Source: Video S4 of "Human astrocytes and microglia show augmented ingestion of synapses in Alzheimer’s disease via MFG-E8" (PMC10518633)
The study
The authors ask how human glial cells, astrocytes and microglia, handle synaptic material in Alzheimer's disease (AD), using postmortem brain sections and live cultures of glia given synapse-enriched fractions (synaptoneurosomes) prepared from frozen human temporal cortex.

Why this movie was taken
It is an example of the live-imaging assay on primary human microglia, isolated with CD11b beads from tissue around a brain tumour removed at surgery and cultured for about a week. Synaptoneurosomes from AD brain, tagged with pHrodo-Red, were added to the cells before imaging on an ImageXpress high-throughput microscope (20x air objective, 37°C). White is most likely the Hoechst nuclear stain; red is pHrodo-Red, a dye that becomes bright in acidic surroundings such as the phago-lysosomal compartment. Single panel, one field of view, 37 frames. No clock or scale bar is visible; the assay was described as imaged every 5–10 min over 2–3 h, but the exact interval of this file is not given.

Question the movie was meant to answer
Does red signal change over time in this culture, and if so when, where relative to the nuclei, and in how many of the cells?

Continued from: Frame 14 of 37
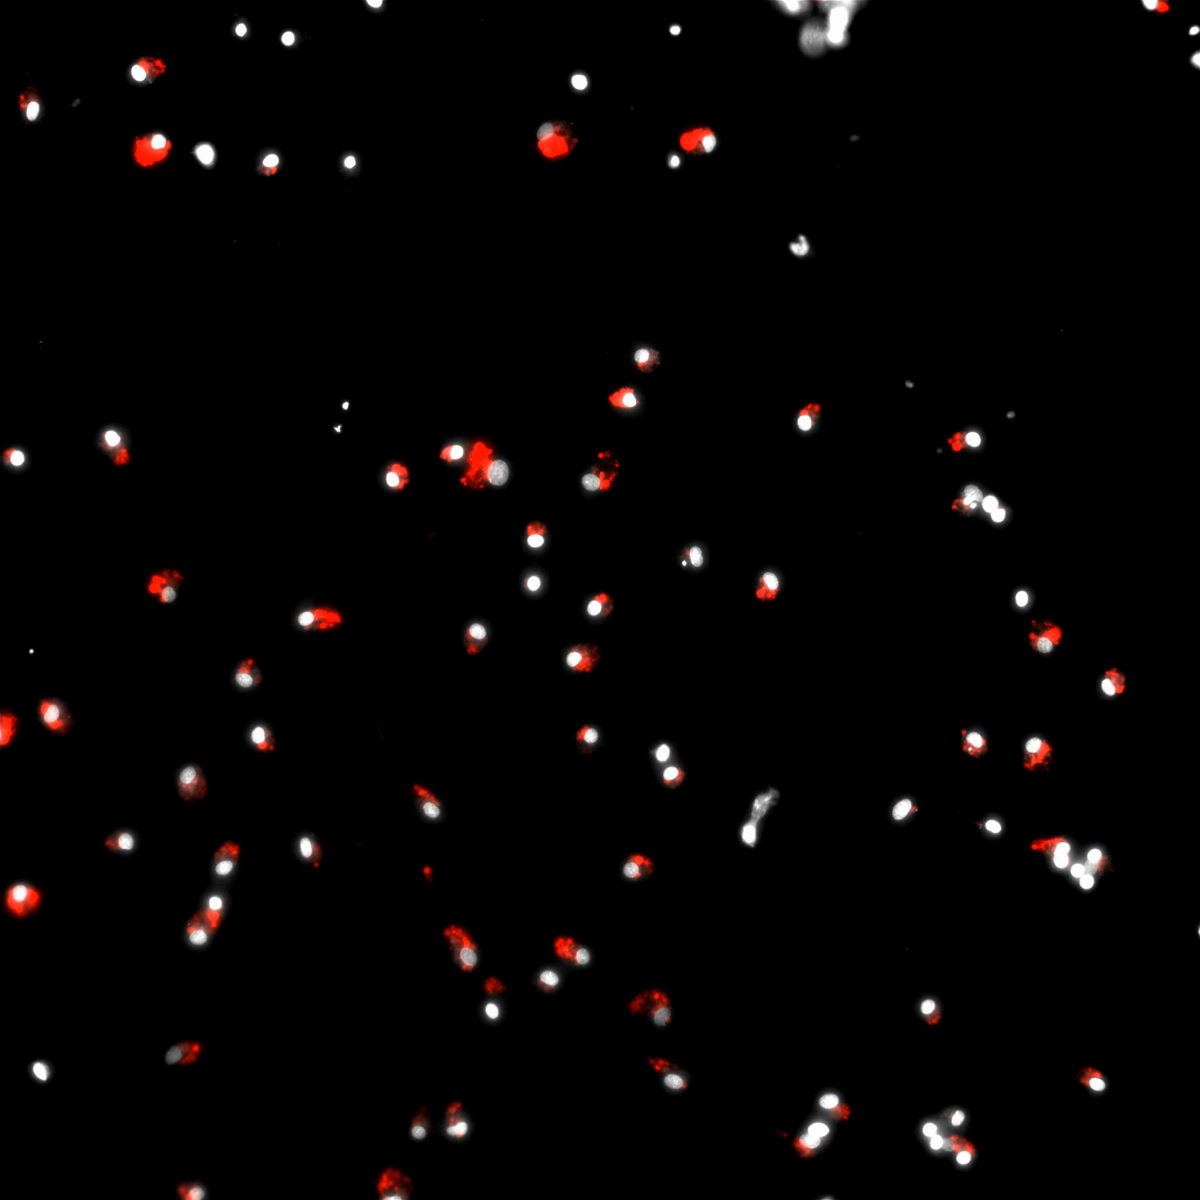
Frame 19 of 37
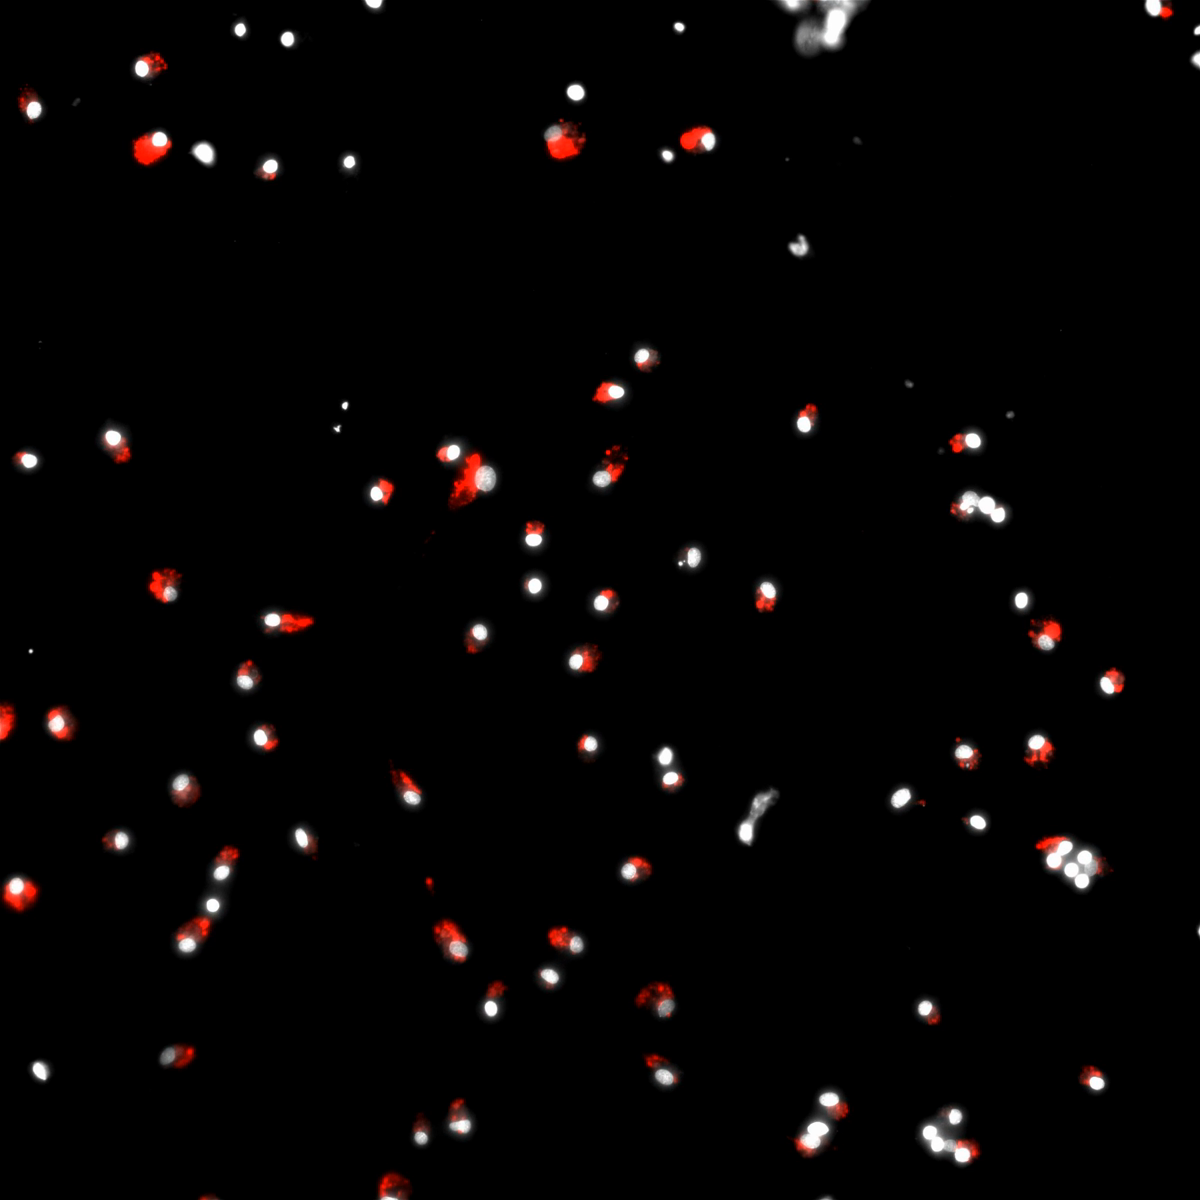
The microglia now begin to lose pHrodo signal slowly while they crawl and change shape. Still about 60 of 80 nuclei are positive and I see no clear new responder, but total signal drops about 5% since frame 14 and many well-separated loads dim while their nuclei stay equally bright. In mouse microglia, pHrodo on synaptosomes falls as cargo is degraded (PMC12274743). Digestion could outrun new uptake here too, but rising phagosome pH or dye bleaching would also dim it.

The elongated cell keeps advancing nucleus-first, its cargo packed behind, while another moves cargo-first and stretches its granules into a tapering trail. The large-nucleus cell's granular mass also extends into a tongue, probably as phagosomes fill a protrusion or lagging cell rear.

Separating cells clarify ownership: in one short chain, the lower cell pulls away with the cargo, leaving the middle nucleus nearly dark. Conversely, the clump I thought might be unrelated to its nearby nucleus now reaches back toward it, favouring a single stretched cell. One tiny punctum is left beside a weakly positive cell, in a thin process or as a shed fragment.

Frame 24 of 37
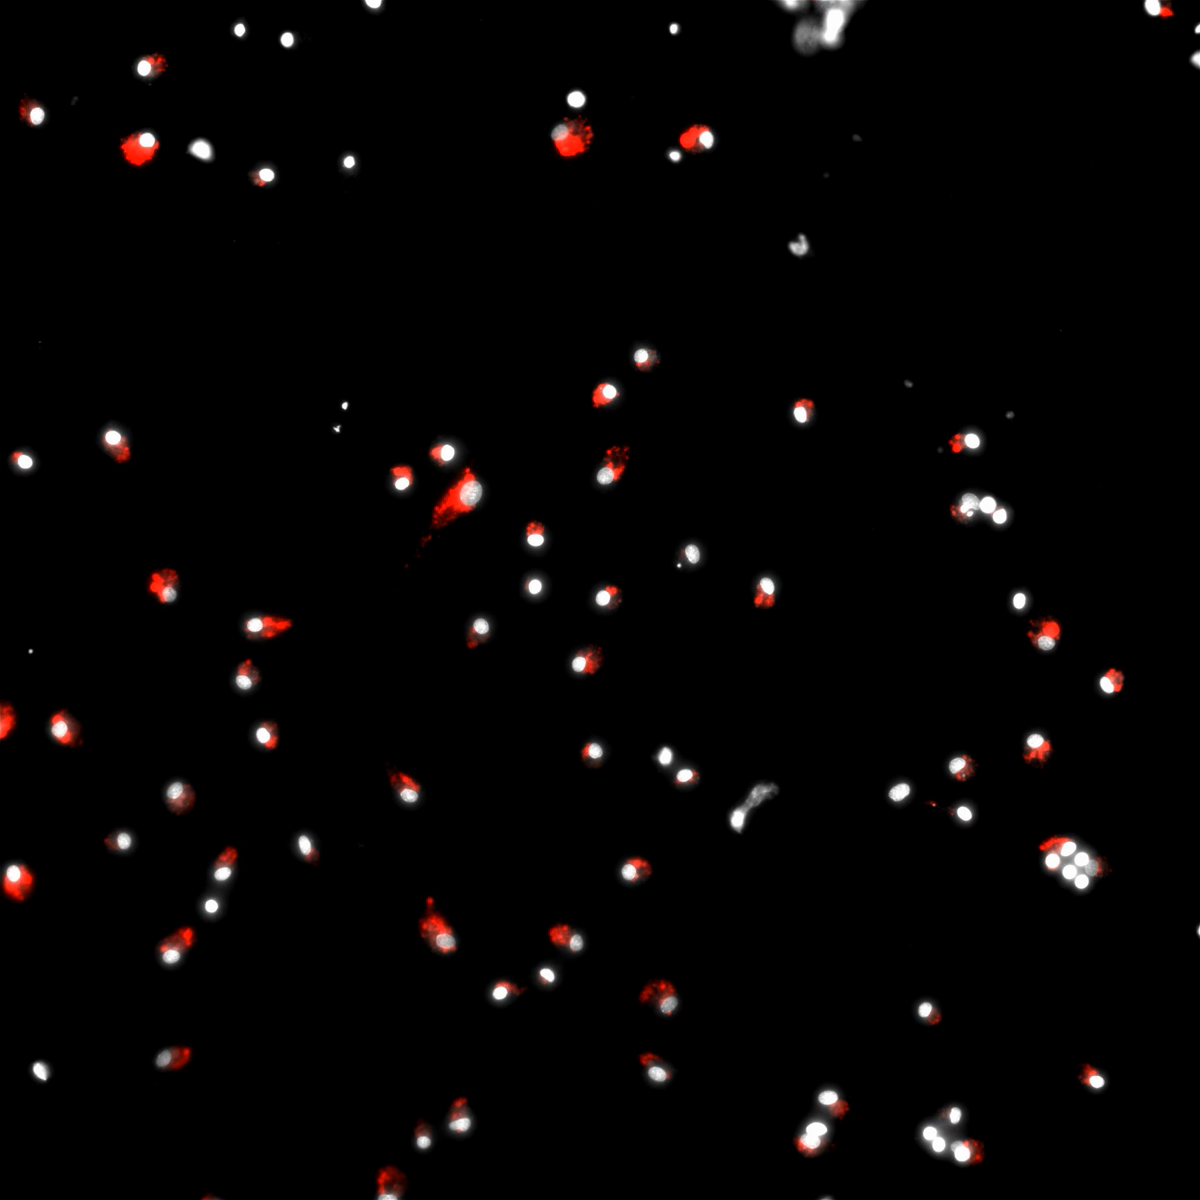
Acidified signal keeps draining slowly from many microglia although few leave the positive group. About 60 of 80 nuclei still carry pHrodo, with no strong new responder, while total signal is another 6% or so lower than at frame 19. Well-separated cells dim unequally: some hold steady, others have lost a third or more since the peak. Uniform bleaching alone does not easily explain that, though the display's limits can exaggerate it.

The large-nucleus cell changes most. Its tongue draws out into a taper, and the nucleus follows in that direction, which favours a leading protrusion over the lagging rear I had left open. Beyond the tip, faint puncta that have sat almost still since about frame 9 brighten and lengthen into a line. A thin unlabelled process may already have reached there, or the cell may be growing toward stray fragments.

Another loaded cell and an outlying punctum close in on each other over several frames, until a thin granular link spans the gap. Retraction of a thin process would do this, although contact with a stray fragment would look similar.

The elongated cell still crawls nucleus-first, while a neighbour of the large-nucleus cell swings its cargo around its nucleus, so individual cells can repolarise. The lower cell of the chain carries its load further away, leaving the middle nucleus dark.

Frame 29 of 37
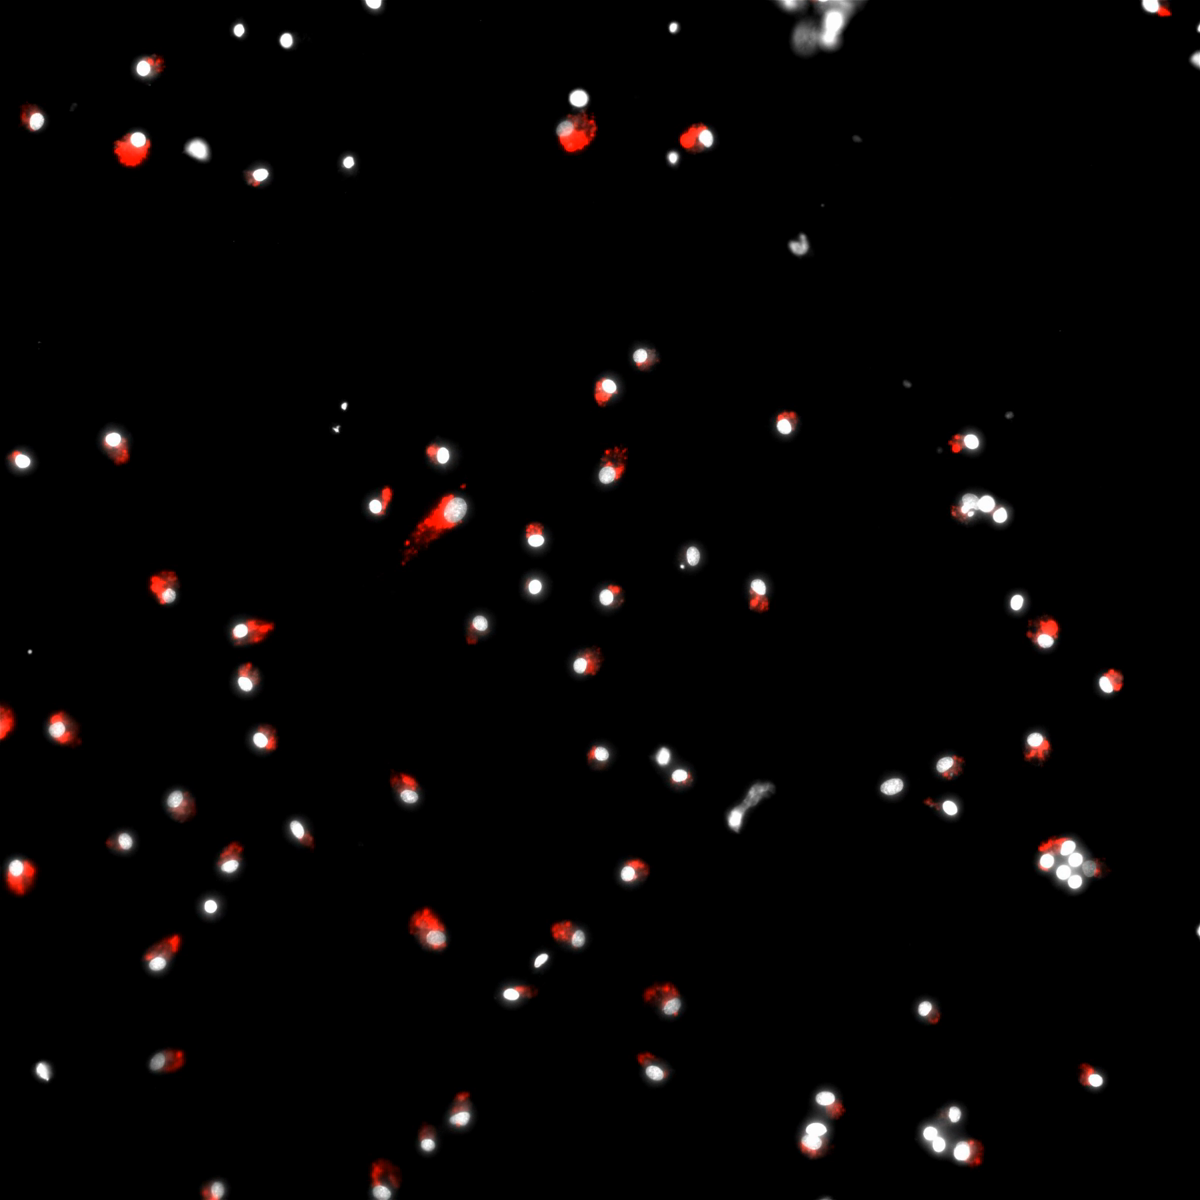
One weakly loaded microglial cell, lying between two loaded neighbours, abruptly collapses. Between frames 24 and 25 its already fading pHrodo vanishes and its nucleus jumps a short way; the nucleus then stays a small, bright oval, about a fifth to a quarter smaller in area, and barely moves. Neighbours keep their signal, so a focus change is unlikely. Death with nuclear condensation and loss of lysosomal acidity fits best, though detachment could contribute.

Elsewhere about 60 of 80 nuclei remain positive with no clear new responder, and one added positive cell crawled in from the field's edge. Total signal falls another 6–7%, continuing the slow dimming.

The large-nucleus cell's leading protrusion lengthens, takes in the puncta ahead and fills with granules while the nucleus follows. A punctum trails behind that nucleus, probably in a thin rear process. Its smaller neighbour now moves nucleus-first, stretching its cargo into a short tail.

Other outlying puncta look increasingly cell-owned. The granular tip linked to a loaded cell withdraws within about three frames as its load rounds up, probably through actomyosin-driven retraction. The weakly positive cell at the punctum it had seemed to leave now shows a short granular trail, favouring a thin process over shed material. In the chain, the upper cell also draws away with its cargo, confirming that the middle nucleus has almost none.

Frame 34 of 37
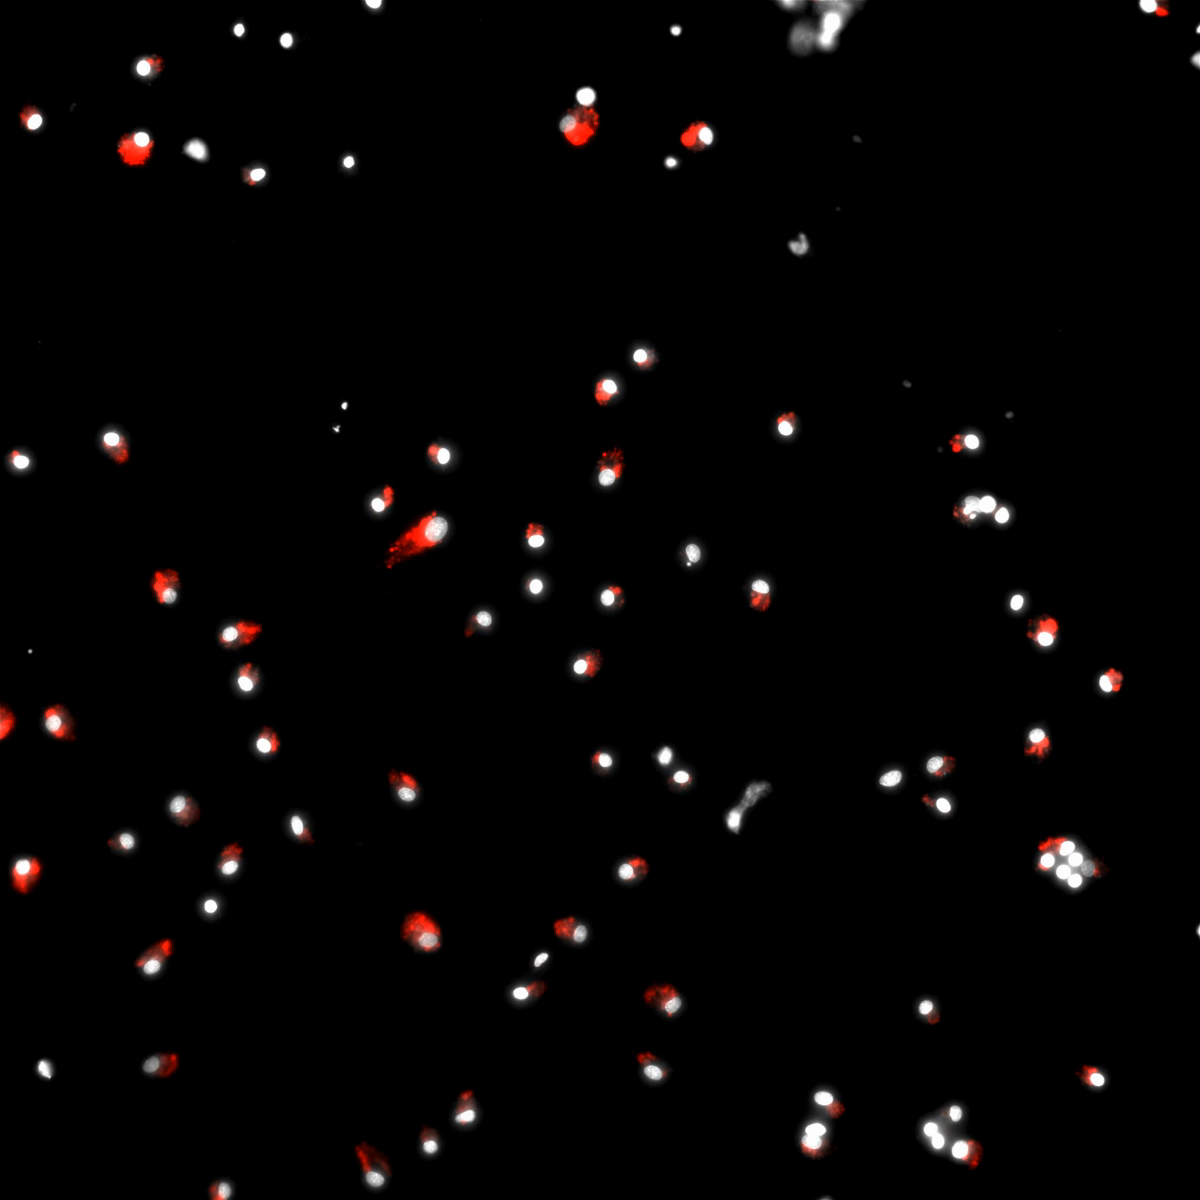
The microglia's acidified signal continues to drain while cell shapes keep changing. About 60 of 80 nuclei still carry pHrodo and I see no clear new responder, but total signal falls another 9% or so. Some single cells now show under half of their peak signal while others have hardly dimmed, as gradual digestion or pH recovery at different rates would produce; bleaching may add to it.

The large-nucleus cell is now catching up with its own leading protrusion. Its nucleus advances farther than the tip does, so the cell shortens and the granules scattered toward the tip pack into a denser wedge. This is probably actomyosin pulling the rear forward after extension. The denser signal more likely reflects crowding than fresh uptake.

Other loaded cells are out of step. One at the field's lower edge stretches its cargo into a taper and its nucleus follows, while another draws a broad granular mass into a rounder one. The smaller neighbour has nearly paused, with its load still beside its nucleus.

A dark cell stays against a heavily loaded one without gaining signal, so proximity to a feeding cell does not bring visible transfer here.

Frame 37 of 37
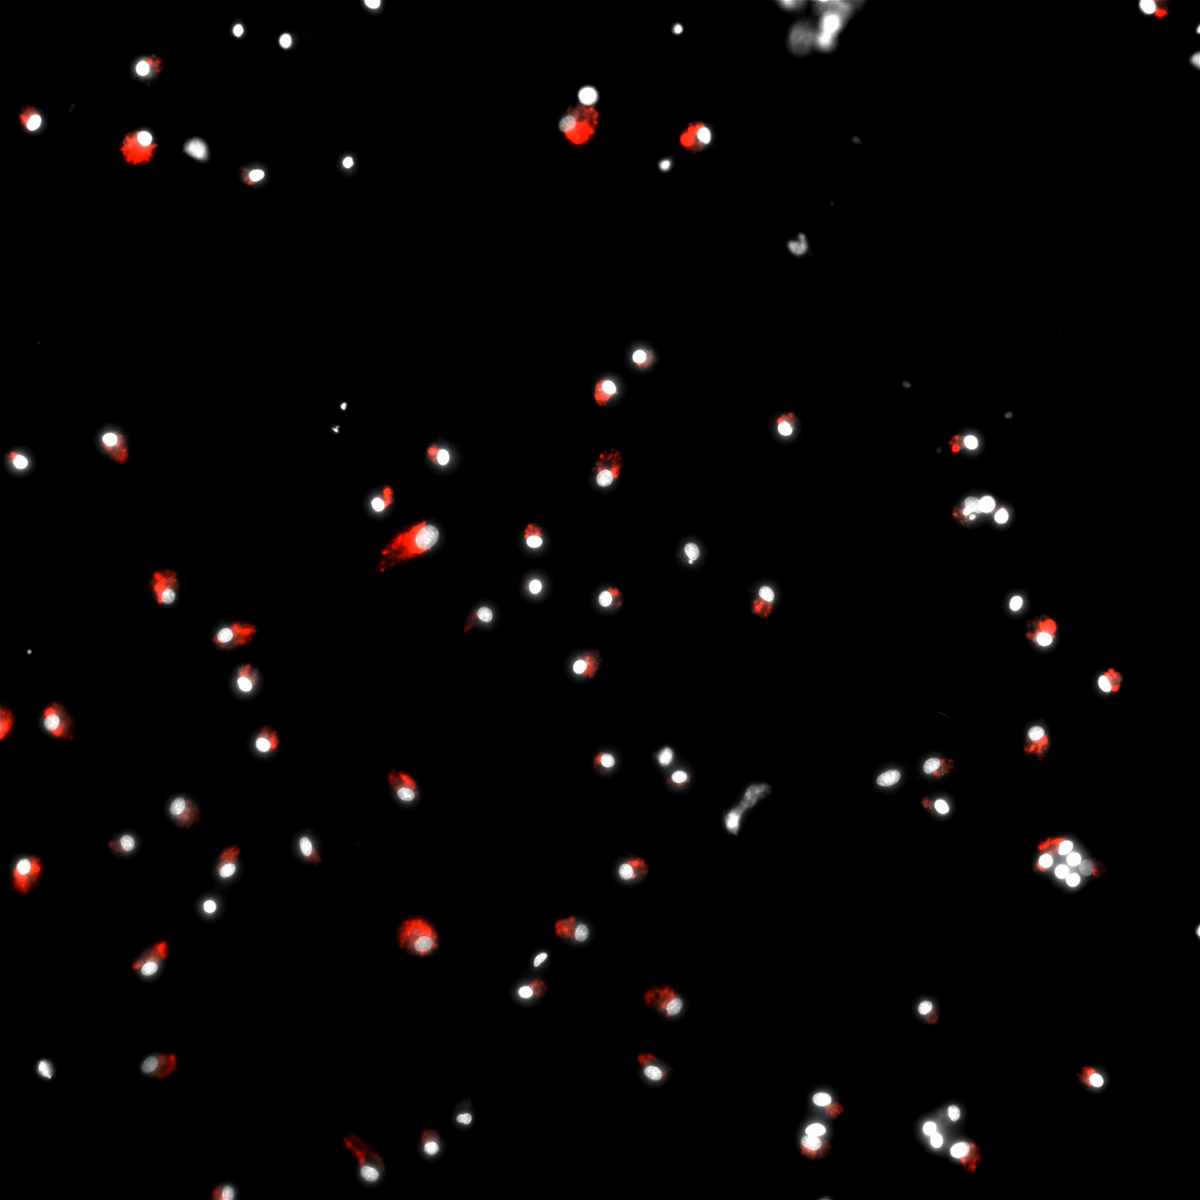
One microglial cell near the lower edge abruptly loses its acidified cargo, a sharper loss than the slow dimming around it and much like the collapse seen after frame 24. Its pHrodo signal disappears between frames 34 and 35 and stays absent. The remaining nucleus shrinks over the next frames to little more than half its former area, and a faint unacidified haze persists where the granules were. Neighbours keep their signal, so a focus change across the field is unlikely. Sudden death with membrane rupture and collapse of lysosomal acidity fits best; digestion should fade more gradually, though expulsion of cargo remains possible.

Elsewhere just under 60 of about 80 nuclei remain positive with no clear new responder, but their signal keeps falling: the field now holds about a third less than at its peak. The large-nucleus cell keeps closing on its leading tip, and the tapered cell near the lower edge extends its cargo further as its nucleus follows. Overall, most cells acidified cargo early beside their nuclei, then carried and rearranged it as the signal slowly declined; a persistent minority never visibly responded.

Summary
Primary human microglia engulf synaptic fragments into phagosomes. From other work, proton pumps and lysosome fusion then acidify these compartments, the step pHrodo reports. At frame 1 almost no cargo was acidified. The first cell brightened at frame 2, and by frame 4 roughly 45–50 of about 80 nuclei had signal beside them. This was about 15 minutes in if frames are 5 minutes apart, the stated interval that best fits 37 frames within 3 hours.

Between frames 4 and 10, recruitment slowed to about 60 positive nuclei while separate granules thickened into masses, probably as more phagosomes acidified and crowded together. Total signal peaked near frames 10–11, then fell steadily to about two thirds of that by frame 37. The share of positive cells hardly changed, so most cells dimmed rather than emptied. Digestion outrunning uptake would do this, as in mouse microglia (PMC12274743); rising pH or bleaching could contribute. Meanwhile loaded cells crawled and rearranged their cargo. The large-nucleus cell filled a leading protrusion by frame 29, and its nucleus closed on the tip by frame 37. Two cells abruptly lost their signal, at frames 25 and 35, as their nuclei shrank.

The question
Yes. pHrodo rises early, peaks and then slowly declines: it is barely detectable at frame 1, begins at frame 2, is widespread by frame 4, peaks at frames 10–11 and is about a third lower by frame 37. Signal lies mostly to one side of the nucleus as granules or packed masses, sometimes in trails. About 60 of 80 nuclei, or three quarters, become positive, and just under 60 still are at the end.

The movie answers timing and location clearly, with frames 1, 2, 4, 10 and 37 most useful, but the share of cells only partly. Cell borders are unlabelled, clusters hide ownership, nuclei enter and leave, and bright signal saturates. One field without an uptake-blocked or non-AD control cannot prove phagocytosis or show a disease effect.

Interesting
1. Loaded cells dim unequally after the peak: among 16 well-separated ones, 14 fell by more than a tenth, the median to about two thirds, some to under half, while others barely changed. Their nuclear stain did not fade in step. I am confident of the decline, unsure of its cause. A pH-insensitive cargo label, protease inhibitors and a less frequently exposed field would separate digestion, pH change and bleaching.

2. Two loaded cells lose pHrodo within one frame, each leaving a smaller nucleus, at frames 25 and 35; the later one also leaves faint haze. Membrane rupture or lysosomal damage is plausible, but two events leave detachment or expulsion open. Longer imaging with a membrane-impermeant dye and a galectin-3 reporter would help.

3. Cargo leads in some migrating cells and trails in others, and the large-nucleus cell sends granules into its protrusion. Phagosome position may follow changing polarity rather than fixed direction. I am confident of the variation, less so of the mechanism. Membrane and microtubule labels with low-dose nocodazole would test active transport.

